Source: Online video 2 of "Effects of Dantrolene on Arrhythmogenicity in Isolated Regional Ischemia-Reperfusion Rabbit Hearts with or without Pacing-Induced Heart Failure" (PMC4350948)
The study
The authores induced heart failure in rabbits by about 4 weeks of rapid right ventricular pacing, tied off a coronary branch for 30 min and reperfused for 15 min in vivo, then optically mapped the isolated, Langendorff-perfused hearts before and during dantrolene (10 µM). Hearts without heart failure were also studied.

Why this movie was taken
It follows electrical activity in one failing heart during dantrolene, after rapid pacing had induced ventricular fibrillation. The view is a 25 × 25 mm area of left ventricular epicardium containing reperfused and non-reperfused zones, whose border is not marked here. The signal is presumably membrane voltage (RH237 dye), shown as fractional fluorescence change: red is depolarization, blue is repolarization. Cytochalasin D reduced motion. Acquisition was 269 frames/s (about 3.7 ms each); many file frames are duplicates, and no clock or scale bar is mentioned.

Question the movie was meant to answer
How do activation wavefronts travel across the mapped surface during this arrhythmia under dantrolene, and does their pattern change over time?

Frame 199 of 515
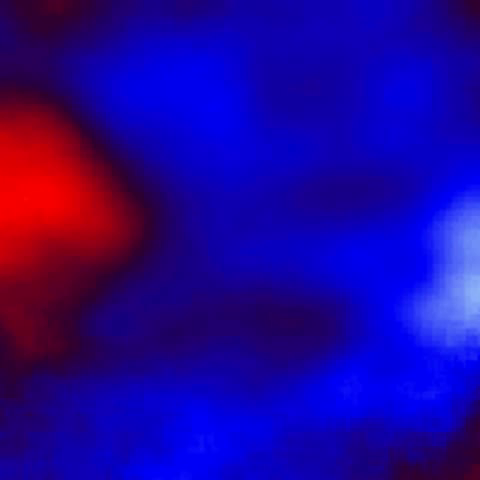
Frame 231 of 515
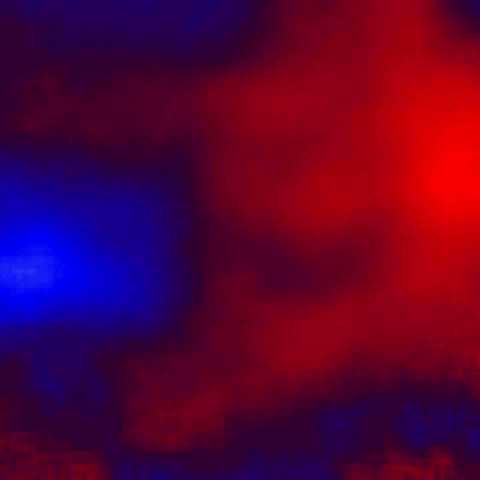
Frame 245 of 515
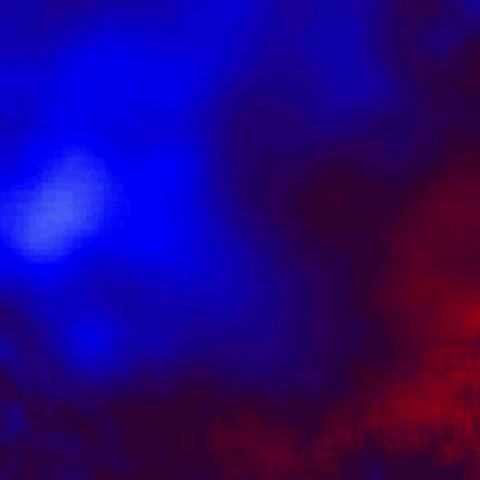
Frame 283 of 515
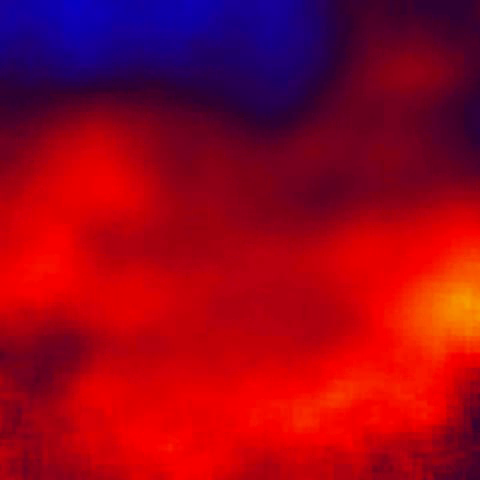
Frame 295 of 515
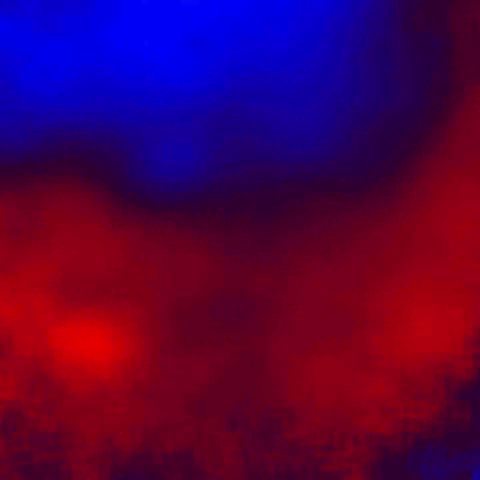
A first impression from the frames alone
The repolarization map repeats every second beat: probable large-scale alternans hidden inside the tachycardia. Seen: at frames 199, 309, 407-412 and 515 the end-of-beat maps share a pattern. The right flank edge is exceptionally strongly repolarized, central islands lag, and (except at 199, when the left side is newly excited) the lower-left side stays depolarized. In the intervening recoveries (245-250, 353-361, 461-470) the right edge is not exceptional. It is still weakly depolarized at 245-250, 353 and along its lower part at 456, and recovery is a smoother gradient away from the entry edge. The patterned maps are about 101-110 file frames apart, roughly 185-200 ms or two cycles at the stated acquisition rate. Strong right-edge depolarization also precedes the patterned maps at 280-283, 382 and 485, and is weaker at 338 and 441, although the beat near 221 breaks this part. Known: voltage and calcium cycling can alternate at short cycle lengths, and ryanodine-receptor behaviour influences this. Inference: the tissue is in a 2-beat state, so the notes' beat-to-beat variation in dispersion may be deterministic. Only four patterned and three intervening recoveries are available, sampled at slightly different phases.

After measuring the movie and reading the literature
Every-other-beat recovery signal at the heart's edge
In one recording of a failing rabbit heart settling from fibrillation into a more orderly rapid rhythm, the signal at the tissue edge fell unusually low on every other beat for seven beats, but too few beats and no motion check mean this could be electrical alternation, leftover movement or chance.

The tests that would settle this either failed or could not be run. Action potential duration does not alternate; motion cannot be checked without raw fluorescence; the paired calcium recording is not supplied; and seven beats cannot give a convincing p value.

What is seen is narrower than the first reader's claim. After duplicate frames are removed, every trough can be located. At the right edge, 6 of 6 complete troughs after frame 191 alternate (-308, -117, -262, -87, -256, -190), and the signal is already at -255 when the film ends. Including earlier beats the longest run is 7 of 9 troughs. The effect occupies roughly the outer 3 mm; it disappears inward and returns with opposite phase near the centre. Of 400 blocks, 37 alternate in one phase and 94 in the other, against 68 in total expected from shuffled beats (p 0.07-0.11). The supposed whole-field repeat is mostly edge: interior maps prefer two beats only weakly, and the central-left region does not (p 0.3).

Wave direction alone is not a good cause: the last three beats spread similarly (r 0.85-0.90), yet edge trough maps alternate. Interior maps over the same beats do not. Interval length does not order the edge troughs, although interval and previous peak explain part of the field and weaken the parity pattern.

Transient discordant alternans is my leading explanation, at 40%. In its favour, the source paper's paced alternans map of this heart, at 140 ms with dantrolene, has a rim-versus-centre layout resembling this one (by eye). Against it, the edge signal behaves like an added wobble: two deep troughs are followed by low peaks. Contracting rabbit hearts above 8 Hz can move fully only every second beat with no electrical alternans (PMC7264405), so motion remains at 27% despite cytochalasin D. Chance is 23%: no unique half-rate frequency emerges, per-pixel lag-2 autocorrelation is not positive, and video 4 has a low-amplitude run of 8 of 9 in the same box. No other movie gives a specific repeat (0 of 3); early video 1 shows two-beat behaviour, but is probably paced.

All six figures were opened. Fig. 5a plots this episode: trace E alternates near 2130-2545 ms, slips near 2700 ms, and resumes; other traces are less regular. The paper does not comment. So a stable "2-beat state" is not supported, and no ryanodine-receptor or dantrolene mechanism is tested. What is possibly new is one more setting, in one heart, for a known kind of behaviour.

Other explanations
1. Half-rate residual motion or edge artefact, about 27%. For: effect concentrated in the outer 3 mm beside the masked corner of the paper's maps, level wobble without duration alternation; PMC7264405 describes contracting rabbit hearts above about 8 Hz moving fully only at every second stimulus without electrical alternans. Against: cytochalasin D; opposite-phase centre; most of the edge box lies above the masked corner. Untestable here.
2. Irregular variation that happens to alternate, about 23%. For: every permutation p is 0.07-0.11 or worse, post-hoc site, no unique half-rate line, video 4's 8 of 9 run, interior weak. Against: large edge amplitude and spatially contiguous phases.
3. Alternating wave entry or collision, about 10%. For: first three beats enter differently (r 0.17-0.54). Against: activation shows no parity and the last three beats match.
4. Trough depth set by interval: partial contributor field-wide (r -0.41), not enough at the edge, where the deep 315 trough has a shorter interval (89 ms) than the shallow 262 trough (112 ms).
5. Duplicate frames, rescaling, sampling phase: rejected.

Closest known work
Nearest opened: PMC4350948 (source), discordant voltage and calcium alternans in this same heart under pacing with dantrolene; same tissue and similar layout, but paced and defined by duration. What is left as new is only that a recovery-level alternation may continue for about seven beats in the unpaced tachycardia at conversion. PMC7264405 (opened, keyword passages): half-rate mechanical response without electrical alternans above 8 Hz in contracting rabbit hearts; supports the motion rival; no cytochalasin. PMC8473906 (opened, keyword passages): failing ischemia-reperfusion rabbit hearts, discordant alternans with nodal lines at the injury border under pacing. PMC6516663 (opened, keyword passages): paced discordant alternans before fibrillation. Abstract only: PMC3390356 (cycle-length oscillation, transient discordant alternans) and PMC10751849 (higher-order repolarization rhythms in human ventricle). Searches 19-22, 26-28, 30, 31 found no report of this exact situation; they cover only open papers.

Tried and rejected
Frame duplication, display rescaling and sampling phase as cause. Alternating activation. Duration alternans (absent). Interval dependence as sole edge cause. Unique half-rate line (not established). Positive lag-2 autocorrelation per pixel (absent). Whole-field two-beat map: interior weak, central-left p 0.3. Run length as a specific marker: failed, since video 4 gives 8 of 9. Full 720-order permutation: p 0.07-0.11. Motion could not be tested without raw fluorescence. Correction to my first draft: interior pairs following parity are 13 of 15, and the last-three-beats argument holds only at the edge.

